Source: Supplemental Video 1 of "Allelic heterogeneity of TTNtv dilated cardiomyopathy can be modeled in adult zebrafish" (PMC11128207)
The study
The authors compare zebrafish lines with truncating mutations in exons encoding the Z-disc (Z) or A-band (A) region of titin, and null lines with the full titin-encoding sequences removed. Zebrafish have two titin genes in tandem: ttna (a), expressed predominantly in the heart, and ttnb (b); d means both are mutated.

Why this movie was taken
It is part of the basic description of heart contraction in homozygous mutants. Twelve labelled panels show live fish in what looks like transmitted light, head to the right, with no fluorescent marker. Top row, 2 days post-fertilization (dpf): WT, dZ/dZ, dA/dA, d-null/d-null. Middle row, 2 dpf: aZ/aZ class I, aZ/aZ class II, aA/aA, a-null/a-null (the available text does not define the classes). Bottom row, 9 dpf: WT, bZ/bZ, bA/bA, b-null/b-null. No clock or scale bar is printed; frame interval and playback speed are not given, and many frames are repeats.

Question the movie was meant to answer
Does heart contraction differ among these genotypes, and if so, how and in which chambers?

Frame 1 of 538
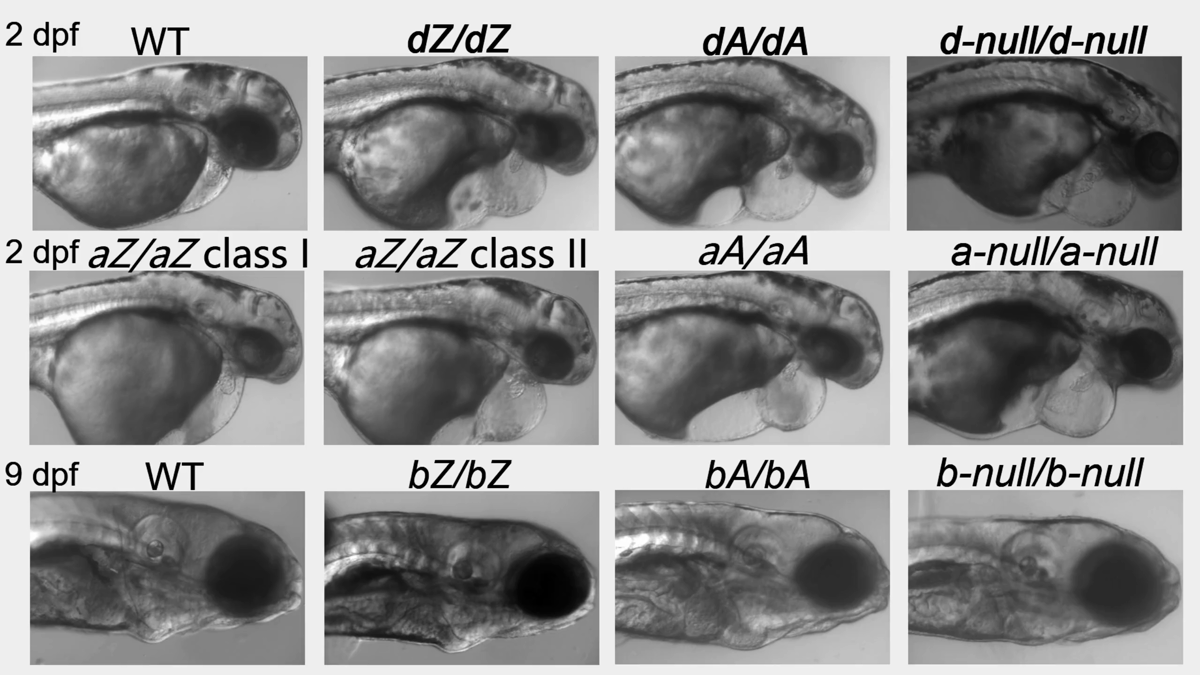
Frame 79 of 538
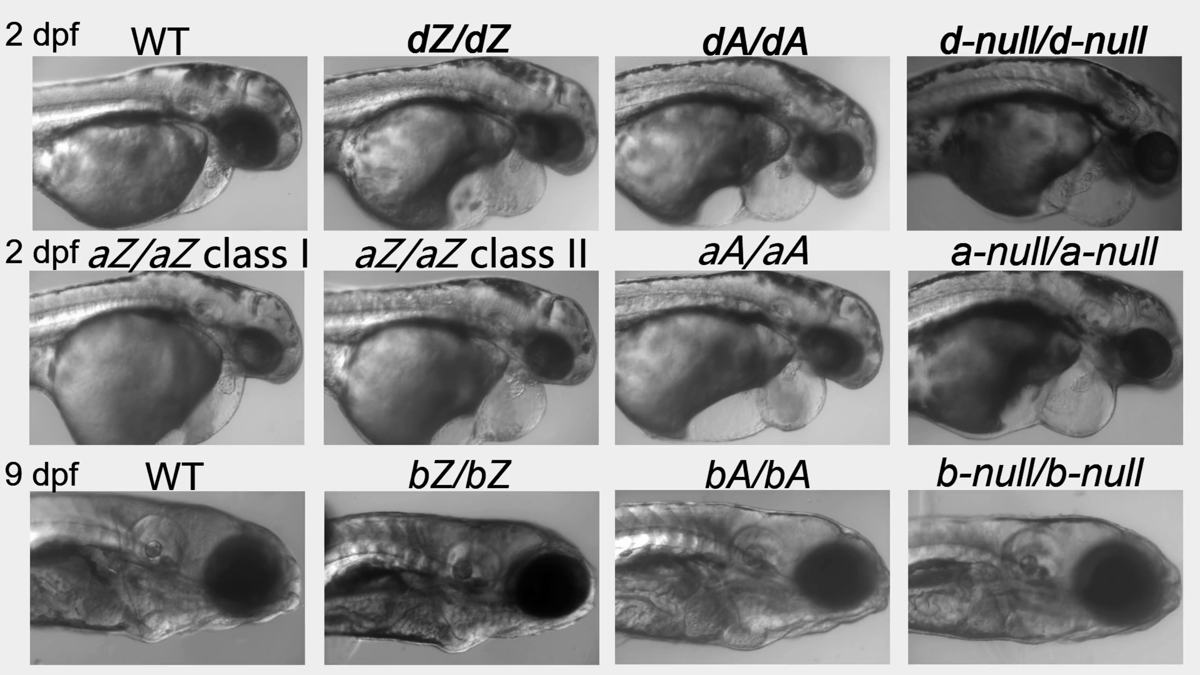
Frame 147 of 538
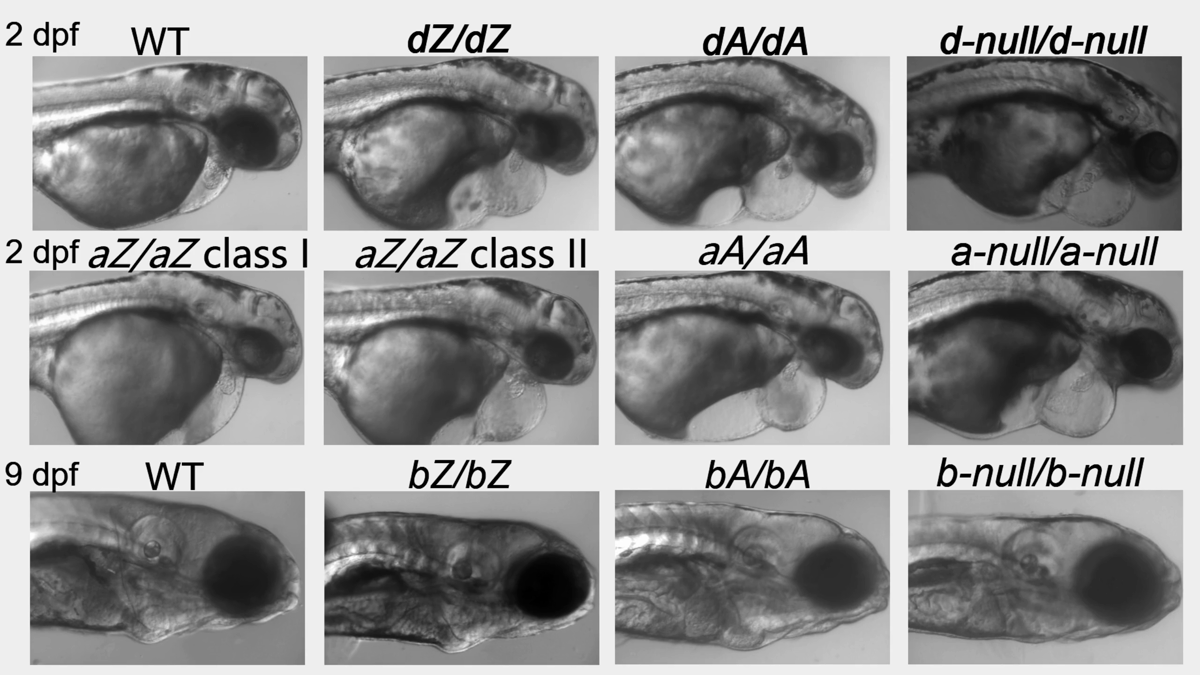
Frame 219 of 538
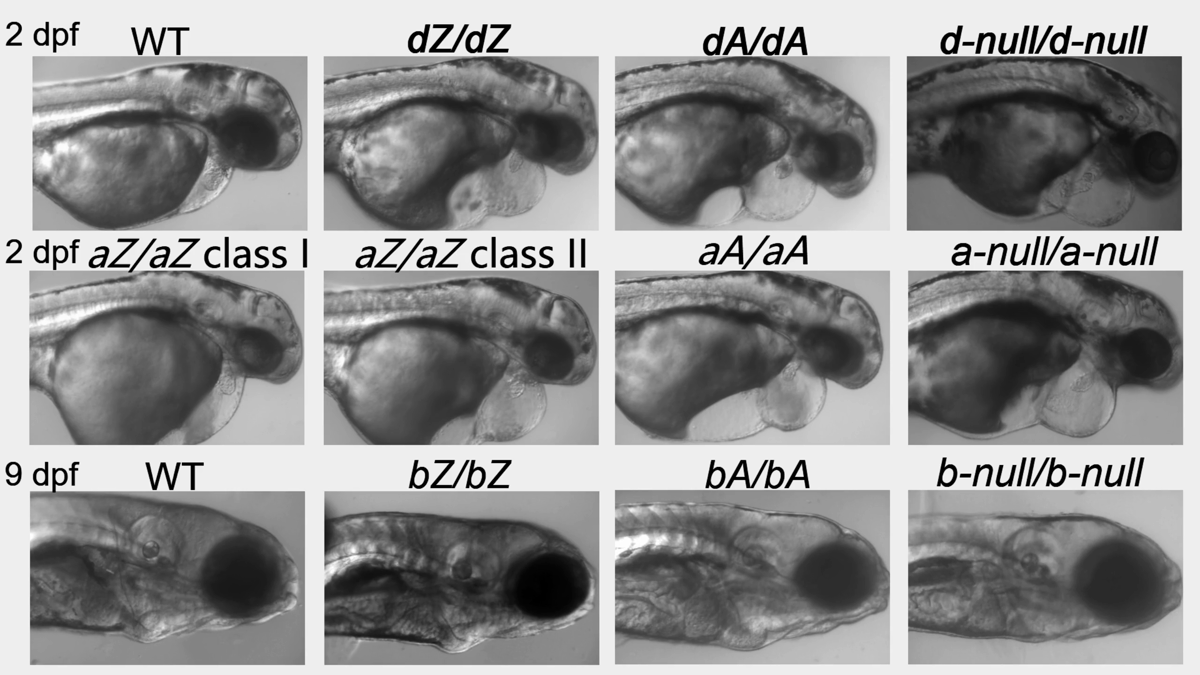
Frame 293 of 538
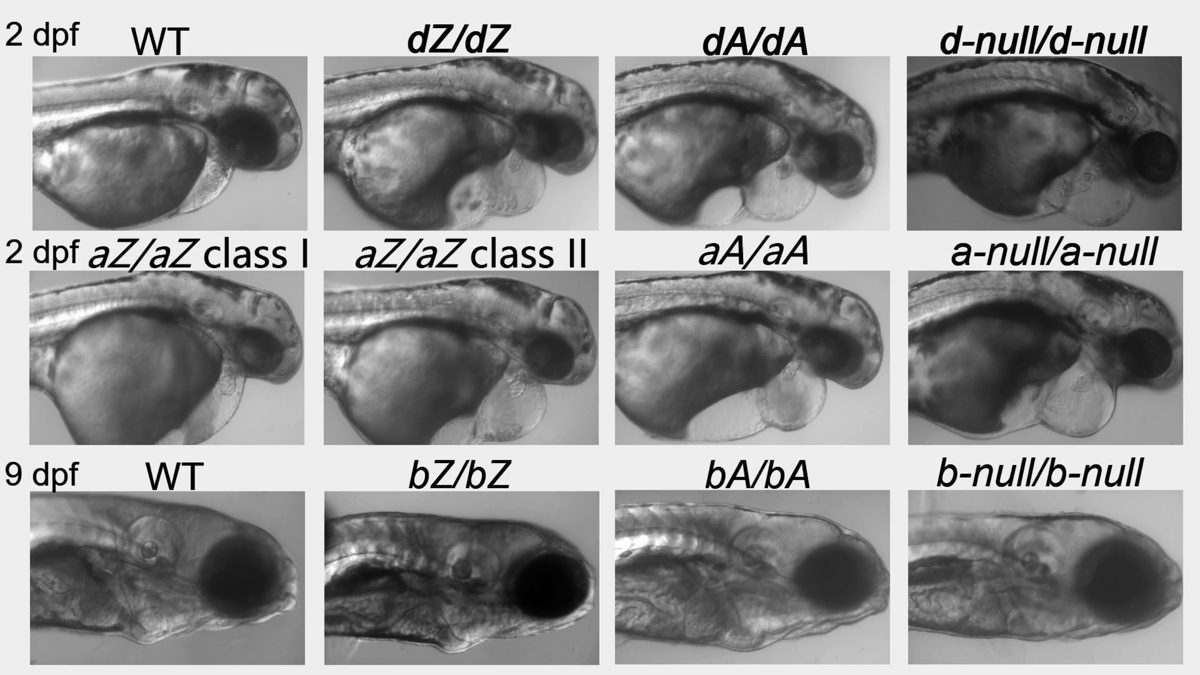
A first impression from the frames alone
Titin loss appears to spare some atrial motion while the ventricle barely deforms. Seen: across repeated cycles the yolk-side chamber of a-null pulses (about 4% area change in the earlier measurements), while the folded chamber keeps its outline and rocks as a unit. In dA the compact chamber is tugged at intervals together with the neighbouring yolk edge. Established: the two zebrafish chambers use different myosins and meet different loads. Inference: ventricular sarcomeres may depend on titin earlier or more strongly, or the atrium may only look better because it shortens against little load. Chamber identity rests on position, and each genotype is one animal.

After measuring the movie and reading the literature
Titin-null fish heart: atrium twitches, ventricle barely moves
In the one filmed embryo lacking the main heart titin gene, the chamber next to the yolk pulses by roughly 2-4% in area and the ventricle by about 1.5%, much as the authors had noted for a related mutant, but the ventricle is not rigid and whether it contracts by itself is undecided.

Titin organises the sarcomere, and zebrafish embryos without the cardiac gene ttna have hearts that hardly beat. The first reader proposed that the atrium keeps some motion while the ventricle only rocks. The tests that could show this (labels, a wild-type atrium, siblings, atrial sarcomere stains) cannot be run on this movie, which shows one animal per genotype.

The contrast is clear in 1 of the 3 mutants I could measure. In a-null, the pale chamber by the yolk changes area by about 4.3% per beat and the folded chamber by about 1.5%, with ratios of 2.0-4.3 across jittered outlines; a plain comparison of early and late images gives only 1.8. Control patches stay still and synthetic strains were recovered. In dA and aA the ranges of the two regions overlap. The authors outline the folded structure as the a-null ventricle (Fig. S1A).

The ventricle does not rock as a rigid unit. It pivots about its head end and its length changes by about 1%. In 8 of 8 full beats it makes a second excursion while atrial area and centre are nearly flat. Three results weaken any claim of independent contraction: the atrial tissue nearest the ventricle moves then too, the phase of smallest ventricular area depends on the outline, and a regression on simultaneous atrial motion cannot exclude delayed recoil. Tilt out of plane is also possible.

The paper already makes the central point: citing this video, it says that residual ventricular movement in aA appeared passive and initiated by the atrium. Its shortening index uses the ventricle only. Striation is lost in a-null heart tissue (Fig. S6D), but chambers are not compared. What the movie adds is strain numbers for one a-null embryo and a mild, unproved objection to 'passive'.

Whether the atrium depends less on titin is untested. A 2-4% pulse is itself very weak, and a small collapsed ventricle could strain less for reasons of load or shape. Other ttna truncations reduce atrial and ventricular area change from 3 dpf, and Z-discs are lost in both chambers of another allele. A still ventricle with a normal atrium is known from 3-OST-7 morphants.

Conclusion: a real but modest difference in one animal, largely in the source paper, with an unsupported step to chamber-specific titin dependence. Rate and chamber order cannot be stated, because the interval between distinct images is unknown.

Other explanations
1. Load or geometry: equal defect, but a thin unloaded atrium strains more than a small collapsed ventricle. For: ventricle small in a-null (Fig. S1D); Z-disc loss in both chambers in another ttna allele. Against: nothing here. About 50%; untested.
2. Chamber-specific titin need (the reader's reading). For: the a-null ratio; F59 striation is lost in a-null heart tissue (Fig. S6D), but no atrial stain is identified for comparison. Against: dA and aA overlap; both chambers weak in other alleles. About 15%.
3. Atrial motion passively driven by ventricle, body or fluid. For: shared period, little near-to-far shortening. Against: larger strain than the ventricle's, still controls. About 10%.
The rest (about 25%) is mixtures or no real contrast, including tilt out of plane: the compact chamber pivots, so its 1.5% may be under- or overestimated.
Separate question, passive ventricle (the authors' view for aA). For: first excursion coincides with atrial shortening; the tissue joining the chambers moves in the second. Against: second excursion with nearly still atrial centre in 8 of 8 beats, and a remainder after regression on simultaneous atrial motion; that regression cannot exclude delayed passive recoil. Undecided.
Compression or noise alone: rejected for a-null.

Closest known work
PMC11128207 (source, opened): nearest. Same movie, same claim in words for aA; differs in genotype and has no atrial measurement. Left as new: strain numbers for one a-null embryo and a non-rigid ventricle.
PMC12854356 (opened): ventricular AND atrial fractional area change in homozygous ttn.2 (ttna) truncations; both markedly reduced from 3 dpf. Differs in age, no full-gene null; plotted values not seen, so its chamber ratio is unknown and may already hold this contrast.
PMC6193003 (opened): ttn.2 sfc9 homozygotes at 72 hpf lose Z-discs in atrium and ventricle; structure only.
PMC4720518 (opened at passages): ttna truncations, severe contractility deficit; no chamber comparison in passages read.
PMC7912658 (review, opened at passages): pickwick and herzschlag, poor contractility; no atrial sparing in passages read.
PMC3849020 (opened at passages): 3-OST-7 morphants at 48 hpf, non-contracting ventricle with normal atrium; a different cause, and that atrium is normal rather than feeble.

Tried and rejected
Single-panel frame differences: dominated by compression keyframes, so settled images were used. Yolk edge and eye edge as static controls: unsuitable, 4.1% and 3.3% raw. dA and aA as further cases of atrial sparing: ranges overlap. aA has a best period near 8.9 images and only about 5 beats. d-null: that fish jerks and drifts, not decomposed. Independent ventricular contraction from regression: not decisive, since a delayed passive response would also leave a remainder. Heart rate and forward order of chambers: not claimed, because the interval between distinct images is unknown and aliasing could reverse the order. Literature searches found no paper on atrial sparing in a ttna null.

